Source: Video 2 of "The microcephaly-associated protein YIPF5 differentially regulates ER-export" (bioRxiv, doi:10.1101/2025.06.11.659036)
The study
The authors remove, deplete or mutate YIPF5, a small membrane protein of the early secretory pathway that is linked to a microcephaly syndrome, and test what this does to protein export from the endoplasmic reticulum (ER), to cell migration and to developing mouse neurons. One protein they follow is SURF4, a receptor that carries certain cargoes from the ER towards the Golgi.

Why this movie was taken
To follow SURF4 and ER exit sites together in living cells. The cells are MCF10A (human breast epithelial line) with YIPF5 knocked out; there is no wild-type panel. Green is GFP-SURF4, stably expressed. Red is Sec24C-mCherry, transiently expressed, a COPII coat protein that marks ER exit sites. Single panel, Airyscan super-resolution live imaging at high magnification. Scale bar 2 µm. The printed clock runs from 0 to 05:51.824 (apparently min:s); the caption gives 351 ms per frame, which does not fit that reading with the roughly 103 distinct frames in the file, so the true frame interval is uncertain.

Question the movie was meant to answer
In cells without YIPF5, what do SURF4-labelled structures look like, how do they behave over time, and where are they relative to Sec24C?

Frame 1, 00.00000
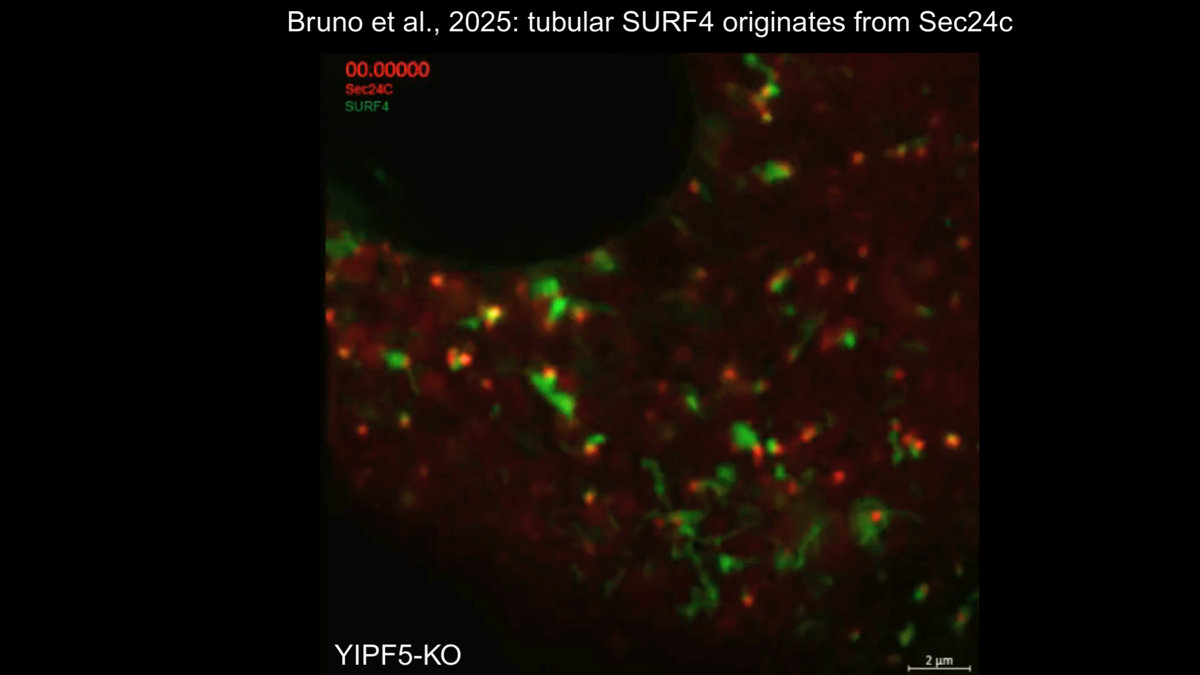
The ER exit machinery of these cells is still organised without YIPF5, although no cargo is labelled, so export itself is not reported. Normally, Sec24C, the cargo-selecting subunit of the inner COPII coat, assembles at ER exit sites, where receptors such as SURF4 gather soluble cargo. Carriers then move through the ER-Golgi intermediate compartment (ERGIC) towards the Golgi, and COPI returns the receptors to the ER. In other cells SURF4 cycles through the ER and ERGIC, and SURF4 itself can induce an elongated tubular ERGIC that speeds soluble cargo (PMC9929512), so some tubulation need not be abnormal.

Here SURF4 is concentrated in discrete compartments around the unlabelled nucleus: compact bodies, a thick rod about 2 µm long, and thin, partly branched tubules grouped away from the nucleus. Sec24C marks scattered exit sites, about three quarters of them within 0.2 µm of SURF4, where chance would give about one in eight, yet the two overlap only partly. That fits coat and receptor occupying adjoining membranes, with SURF4 probably in a post-coat or ERGIC-like compartment. Other exit sites have little SURF4, and some tubules have no Sec24C beside them in this optical plane.

One frame cannot tell whether tubules grow from exit sites, dock there or merely pass by; the movie can test this. Without a wild-type panel, and with both proteins exogenously expressed, it cannot by itself attribute these shapes to YIPF5 loss.

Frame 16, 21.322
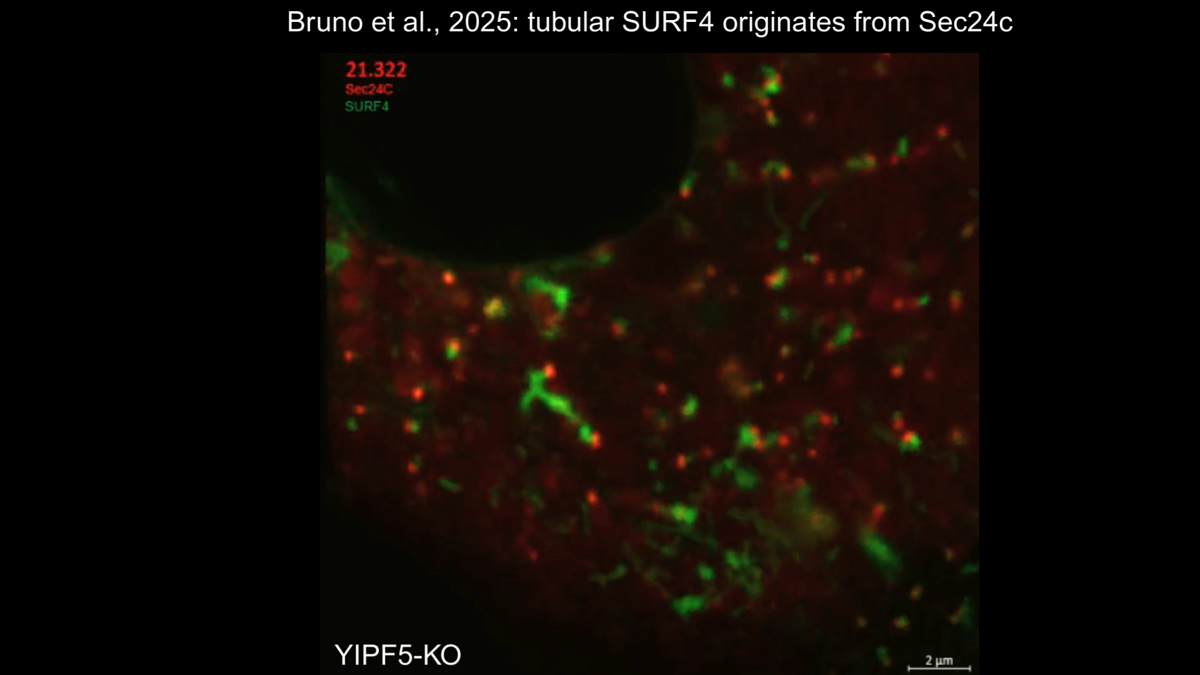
An exit site right of the nucleus is sending out a SURF4 tubule. At the start its SURF4 is a compact body beside Sec24C. By 3.6 s the body has drawn out into a tapering tubule about 4 µm long, still joined to the site and leading away from Sec24C. By 7 s SURF4 at the site has fallen by more than half while Sec24C has not fallen. This loss as the tubule forms favours outgrowth over a passing strand. Covering 4 µm in one 3.55 s clock step needs at least about 1.2 µm/s, which suits motor pulling along microtubules; the caption's interval would need ten times that. The thinned tubule then persists to 21 s, mostly with a SURF4 bead near its tip, so it is not simply released.

Nearer the nucleus's lower side, the thick rod puts out a side arm by about 7 s. By about 14 s a narrow SURF4 bridge links its other end to a smaller SURF4 body, giving a branched structure about 3 µm long that persists to 21 s. Sec24C stays at the branch shoulder and caps the far end, with weaker patches along the shaft, so long-lived exit sites probably anchor a shared membrane that is only patchily coated. The far exit site and its SURF4 were there before the bridge, so joining, or a link moving into focus, is as plausible as growth from that site; continuous signal does not prove fusion.

The peripheral tubule cluster has also rearranged into shorter pieces, by breakage or by leaving the focal plane.

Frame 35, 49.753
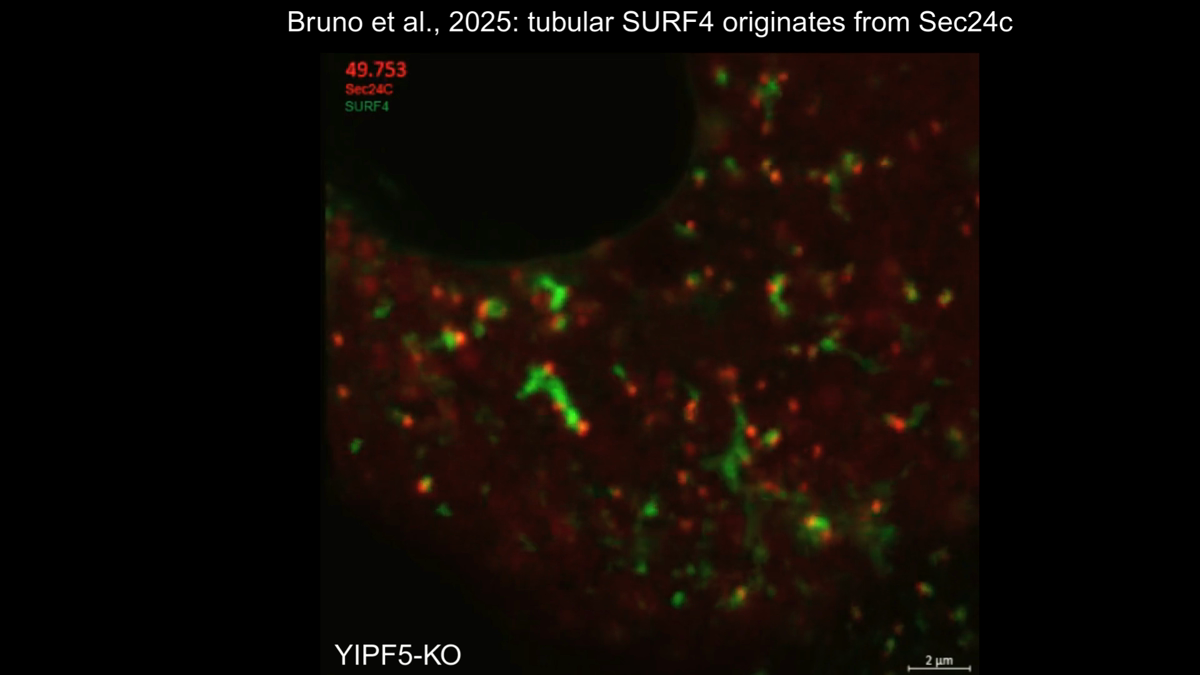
The SURF4 membranes include both moving tubules and long-lived ones held at exit sites. The tubule sent out right of the nucleus stays joined to its exit site until about 36 s, with its distal bead now beside another Sec24C spot, then fades by 39 s. By 43 s its site holds about a quarter of its starting SURF4 but as much Sec24C as before. The coat therefore stays while receptor membrane leaves, as reported for cargo carriers in other cells (PMC7390636).

Near the cell edge, a thin tubule about 7 µm long at 28 s shortens to under 4 µm, lengthens again at 36 s and is gone by 50 s. Its thicker end moves over 2 µm along the same line and no obvious Sec24C runs along it, so it is probably a motor-drawn, post-coat carrier, though it could also leave the focal plane.

Lower on the nucleus's right side, a Sec24C-marked site bears a short SURF4 stub at 28 s, a tubule over 2 µm long at 36 s, and a thicker, curled stub by 43-50 s. This out-and-back change supports tubules emerging from exit sites, but a fine strand on the site's other side at 36 s means a tubule threading past remains possible. Farther out, a SURF4 body beside Sec24C has no long tubule at 43 s and bears one of about 2.5 µm at 46 s.

The large branched structure persists, slightly shorter and thicker, with Sec24C capping its end and small patches overlapping its shaft.

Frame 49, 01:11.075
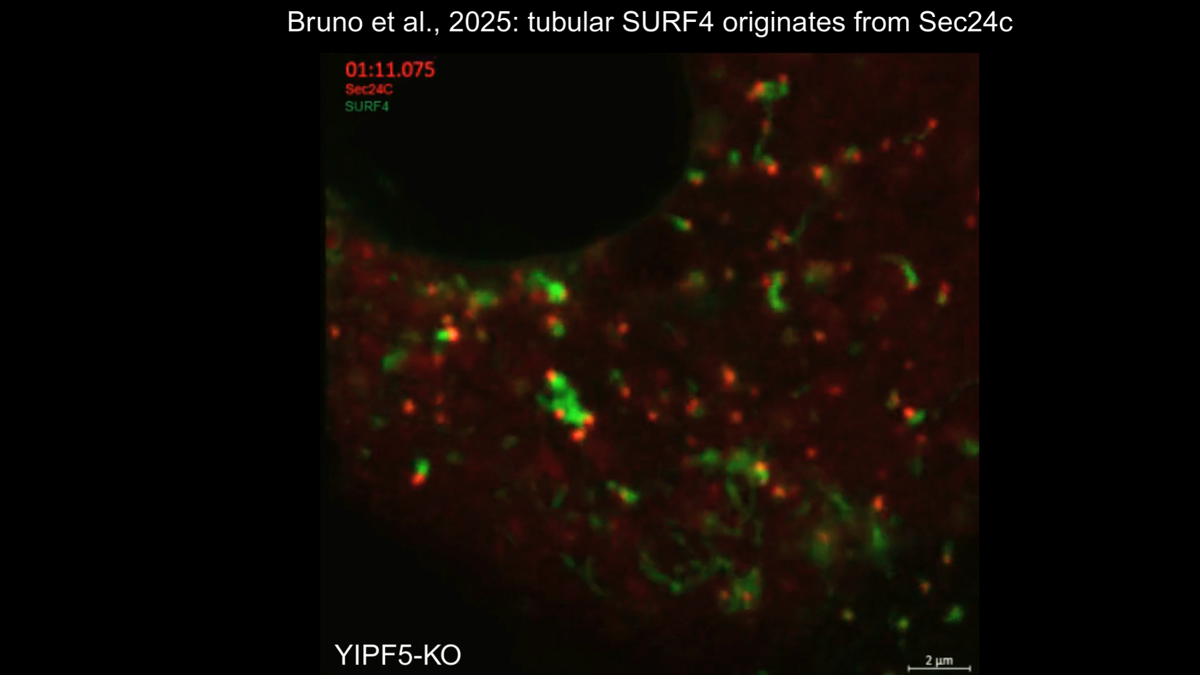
The exit sites are throwing out tubules that either break off or stay attached, while the large SURF4 structure condenses. Farther out on the nucleus's right side, the tubule that appeared at 46 s reaches about 3.5 µm at 53 s. By 57 s a gap separates a distal fragment from the body beside Sec24C, and by 60 s the fragment is a small dot. Appearance from a body followed by a gap fits outgrowth and scission.

Nearby, another Sec24C-SURF4 pair goes from a compact spot at 50-53 s to an elongated body at 57 s and a curled tubule about 2 µm long at 67 s, beginning to shorten at 71 s. Sec24C stays at the base, opposite the tubule, so the coat marks the fixed end and the SURF4 membrane is what extends.

The large structure has lost its long side arm and become a compact, lobed body by about 60 s, while Sec24C sites at its two ends stay roughly 2 µm apart and more Sec24C spots border its flanks. Probably the arm's membrane was drawn back in, though folding or leaving focus could look similar.

The curled stub persists, and at 60 s a thin tubule about 3 µm long joins it to the vicinity of another exit site. By 71 s only a detached fragment remains. A SURF4 tail already pointed from that second site towards the stub at 53 s, so which end it grew from is unresolved.

Toward the cell edge, tubules form a branched web spanning about 5 µm at 67 s, largely without Sec24C, then break into curved pieces one step later. This suggests fast, probably motor-driven remodelling.

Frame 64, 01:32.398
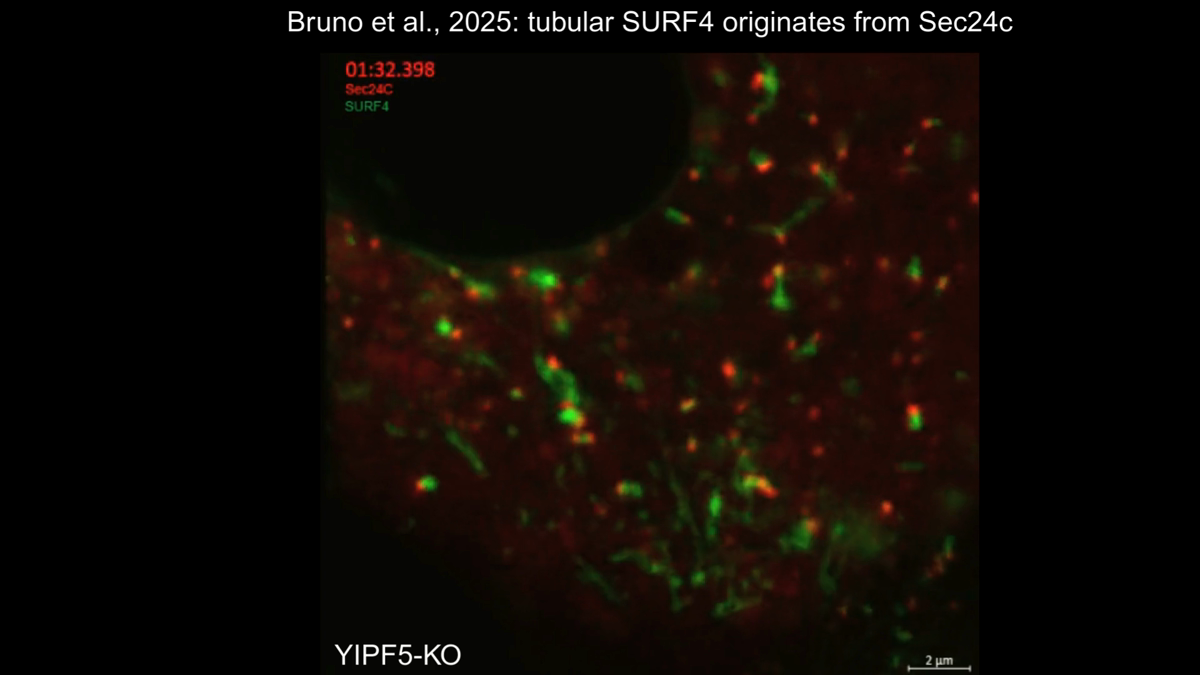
The exit sites are acting as lasting attachment points for SURF4 membranes that keep changing shape. Right of the nucleus, the curled tubule of about 2 µm seen at 67 s shortens step by step into a compact body of under 1 µm by 82 s, with Sec24C still at its base. It has been drawn back rather than released, since no fragment is left behind in this plane. The exit site that gave up most of its SURF4 by 43 s has regained nearly half of its starting amount by 92 s, with Sec24C present throughout.

The large body rounds up until about 81 s, then stretches into a thinner strand by 92 s. Its brightest SURF4 now sits at one end, and Sec24C still marks both ends, so the earlier condensation was reversible.

Left of this body, an exit site bears a SURF4 tail at 78 s. The tail lies apart from it at 82 s and has largely faded by 92 s, which fits a carrier extending and breaking off, though 3.55 s steps miss the break itself. Elsewhere right of the nucleus, tubules sweep past and end up as two arms meeting at a Sec24C spot, so growth from it and capture by it remain equally possible.

Near the peripheral tubules, two Sec24C patches appear to draw together into a bar about 1 µm long, so not every exit site stays fixed. Beside them, a tubule nearly 3 µm long at 82 s shortens, without visible Sec24C along it.

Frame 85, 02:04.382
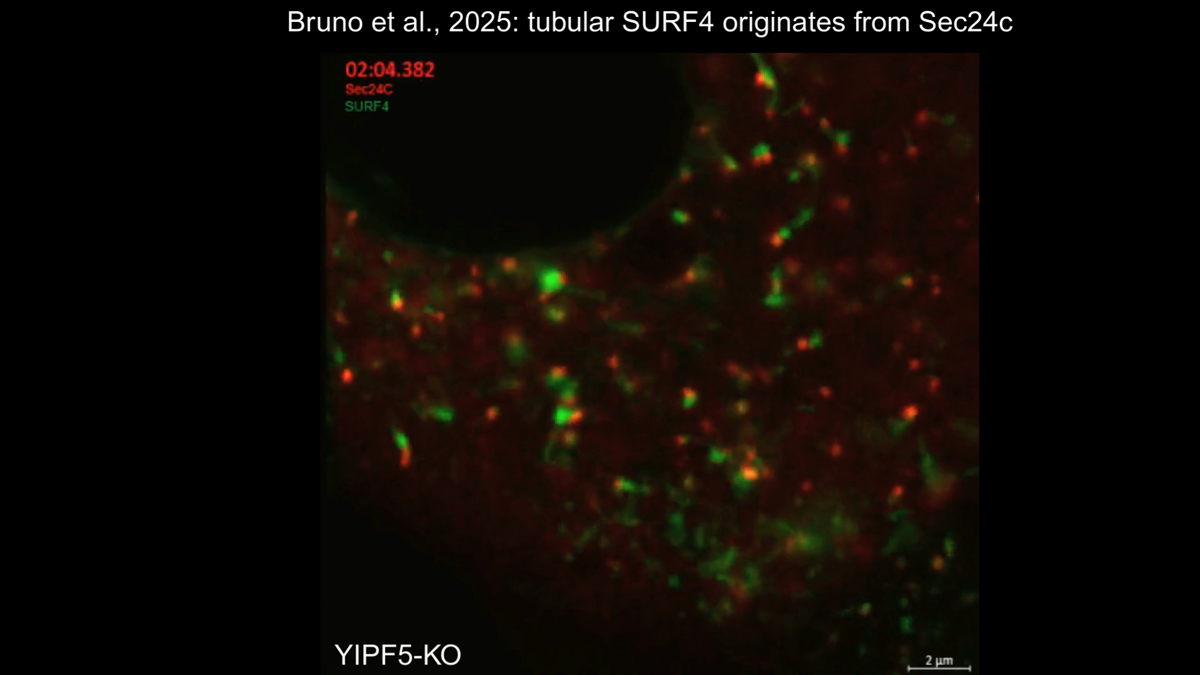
The exit sites keep hold of their SURF4 compartments even as these divide, turn and send out tubules. The large strand resolves by about 103 s into two SURF4 lobes with a Sec24C spot between them, and both persist to 124 s. This may be fission, but a thin connection could remain unseen.

At the left edge, a Sec24C-SURF4 pair swings round and shifts over 1 µm without separating; its Sec24C patch is drawn out by 124 s. Coat and receptor membranes are therefore probably physically linked.

The rounded body beside the nucleus has a new tubule about 1.3 µm long at 124 s. Beside the nucleus's upper right, a SURF4 body next to Sec24C straightens into a stiff rod about 1.3 µm long by 114 s and draws back to a thin remnant by 124 s. Both favour outgrowth. Lower down, a SURF4 rod at a Sec24C site at 124 s is less telling, because a separate SURF4 cluster lay beside that site from about 107 s and lined up with it by 121 s; capture of nearby SURF4 explains it at least as well.

In the peripheral web, a strand over 3 µm long spans from a neighbouring SURF4-Sec24C site to the Sec24C bar at 99-103 s, then parts near the first site by 107 s, so two exit sites are briefly bridged. The bar becomes separate spots and later a compact patch, so the earlier joining was not a stable merger.

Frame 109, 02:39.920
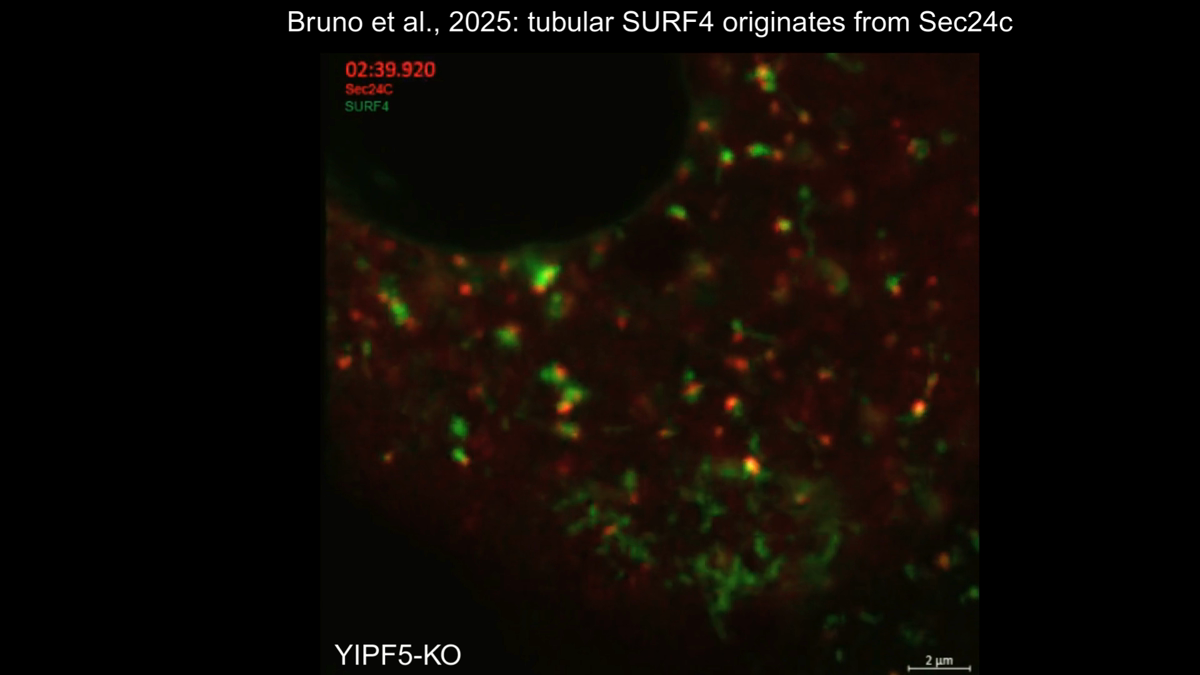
The SURF4 compartments are dividing and rejoining around persistent exit sites, while the peripheral tubules build into a broader web. The two lobes close into one strand by 142 s, so the suggested fission was at best a reversible separation. Around 153 s the strand reaches toward a neighbouring SURF4-Sec24C site, making a beaded chain about 3 µm long, then pulls back by 160 s. Exit sites may therefore exchange membrane through brief bridges, though contact alone would look similar.

At the left-edge exit site, the drawn-out Sec24C patch shows as two spots at 128-131 s and as one again at 135 s, still with SURF4. By 142 s the SURF4 is gone and Sec24C remains, so any link between the two is temporary and the coat outlasts the receptor membrane. The tubule on the juxtanuclear body is gone by 135 s.

Right of the nucleus, the rod's far lobe lies apart from its exit site by 139 s and has become the near end of a tubule of about 3 µm, while the site keeps only a short SURF4 stub beside Sec24C. Detachment of the lobe and its drawing-out into a carrier fits best. The tubule then bends and coils but lasts to 160 s, so not every tubule is short-lived. The peripheral web, largely without Sec24C, spreads below a bright exit site, consistent with post-coat tubules, but its origin remains unresolved.

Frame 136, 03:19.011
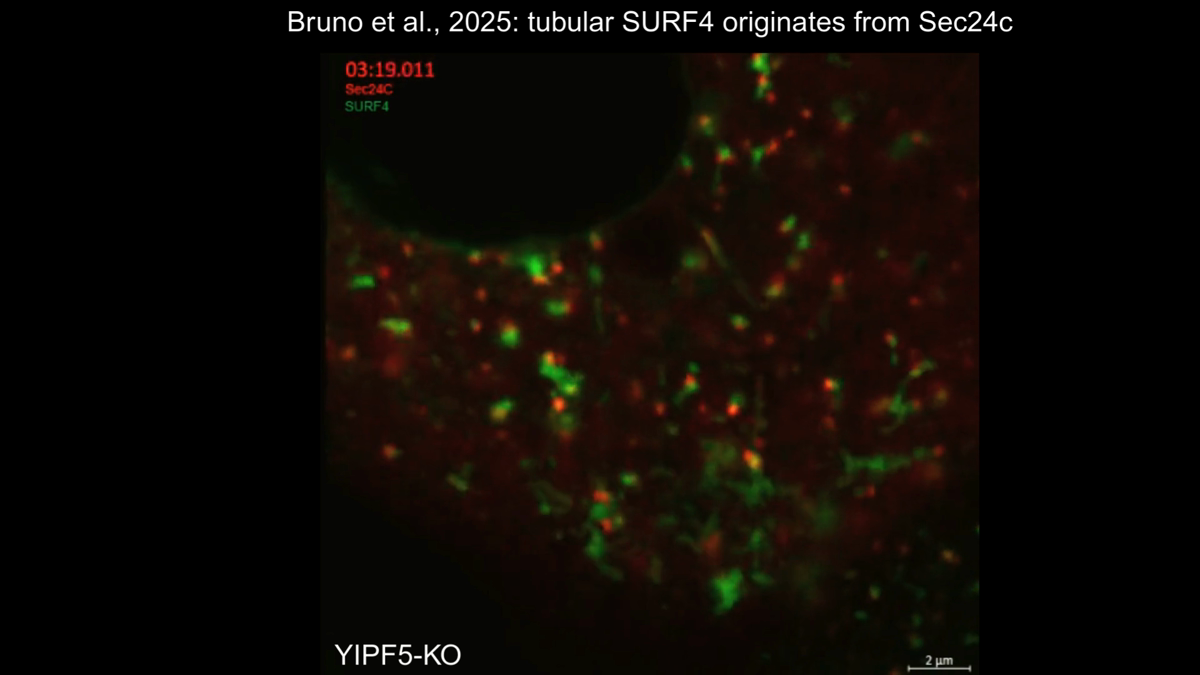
The persistent exit sites continue to reshape SURF4 membrane and to make brief contacts with their neighbours. The central strand straightens into a rod by 178 s, with Sec24C beside it and near its lower end. At 185 s a tubule about 1.5-2 µm long spans the gap to a SURF4-Sec24C body on its left. It is brightest at the left body and tapers toward the rod, with that body's Sec24C on the far side, so growth from the left body is more likely. At 188 s a short tip still points across the gap beside a faint separate piece, and by 192 s the tubule is gone and both bodies remain, which fits breakage or pulling back.

Right of the nucleus, a Sec24C site that carries a short SURF4 tubule meets a longer one at 174 s, about 3 µm long and reaching toward a second Sec24C spot; by 178 s a gap separates it from the first site.

Near the cell edge, a straight tubule absent at 185 s extends about 4 µm by 188 s from close to the bright exit site, and at 192 s reaches about 5 µm, near another Sec24C spot. By 199 s only the distal 3 µm remains, consistent with release or shortening from the near end, probably along a microtubule. The rest of the web partly condenses into clumps.

Sec24C spots flank one peripheral SURF4 clump, and a thin tubule near the nucleus carries some Sec24C signal, so the tubular system is less uniformly coat-free than I suggested.

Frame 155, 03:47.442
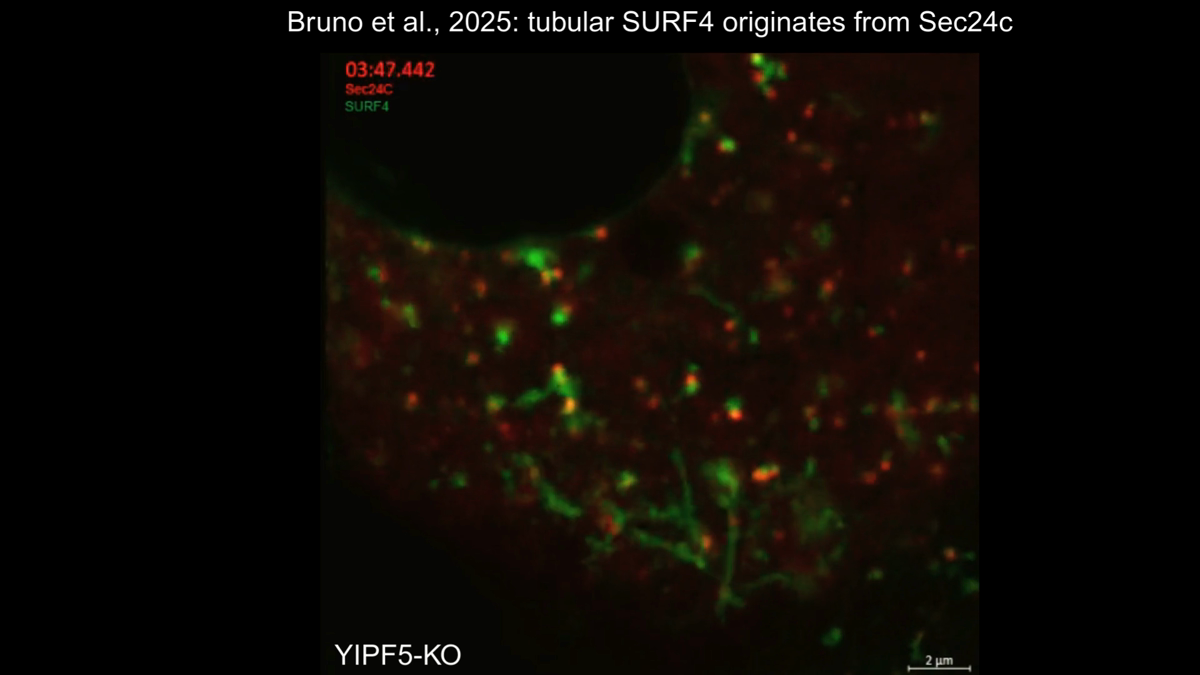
The SURF4 membranes at the cell edge are reorganising from clumps into a network of straight tubules, while the central exit sites keep hold of their SURF4. The large peripheral clump disperses by about 220 s, as neighbouring strands align into an almost continuous band roughly 7 µm long. Two clock steps later, at 227 s, thin tubules up to about 4 µm long cross the region. Straightening this fast suggests motor pulling along microtubules, though the network could partly have moved into focus.

A Sec24C spot inside the web persists through the interval, and at 227 s two tubules converge beside it. Some of the web is therefore closely associated with an exit site, but convergence fits capture as well as outgrowth.

The central body stays compact until 220 s. At 224 s it has an arm reaching the same left-hand SURF4-Sec24C body that it met at 185 s, and by 227 s the arm's tip lies short of that body while its base stays attached. This repeat makes a recurrent route between them more likely than a chance passing tubule, and the thick, attached base favours growth from the central body this time. Transfer of membrane is still not shown.

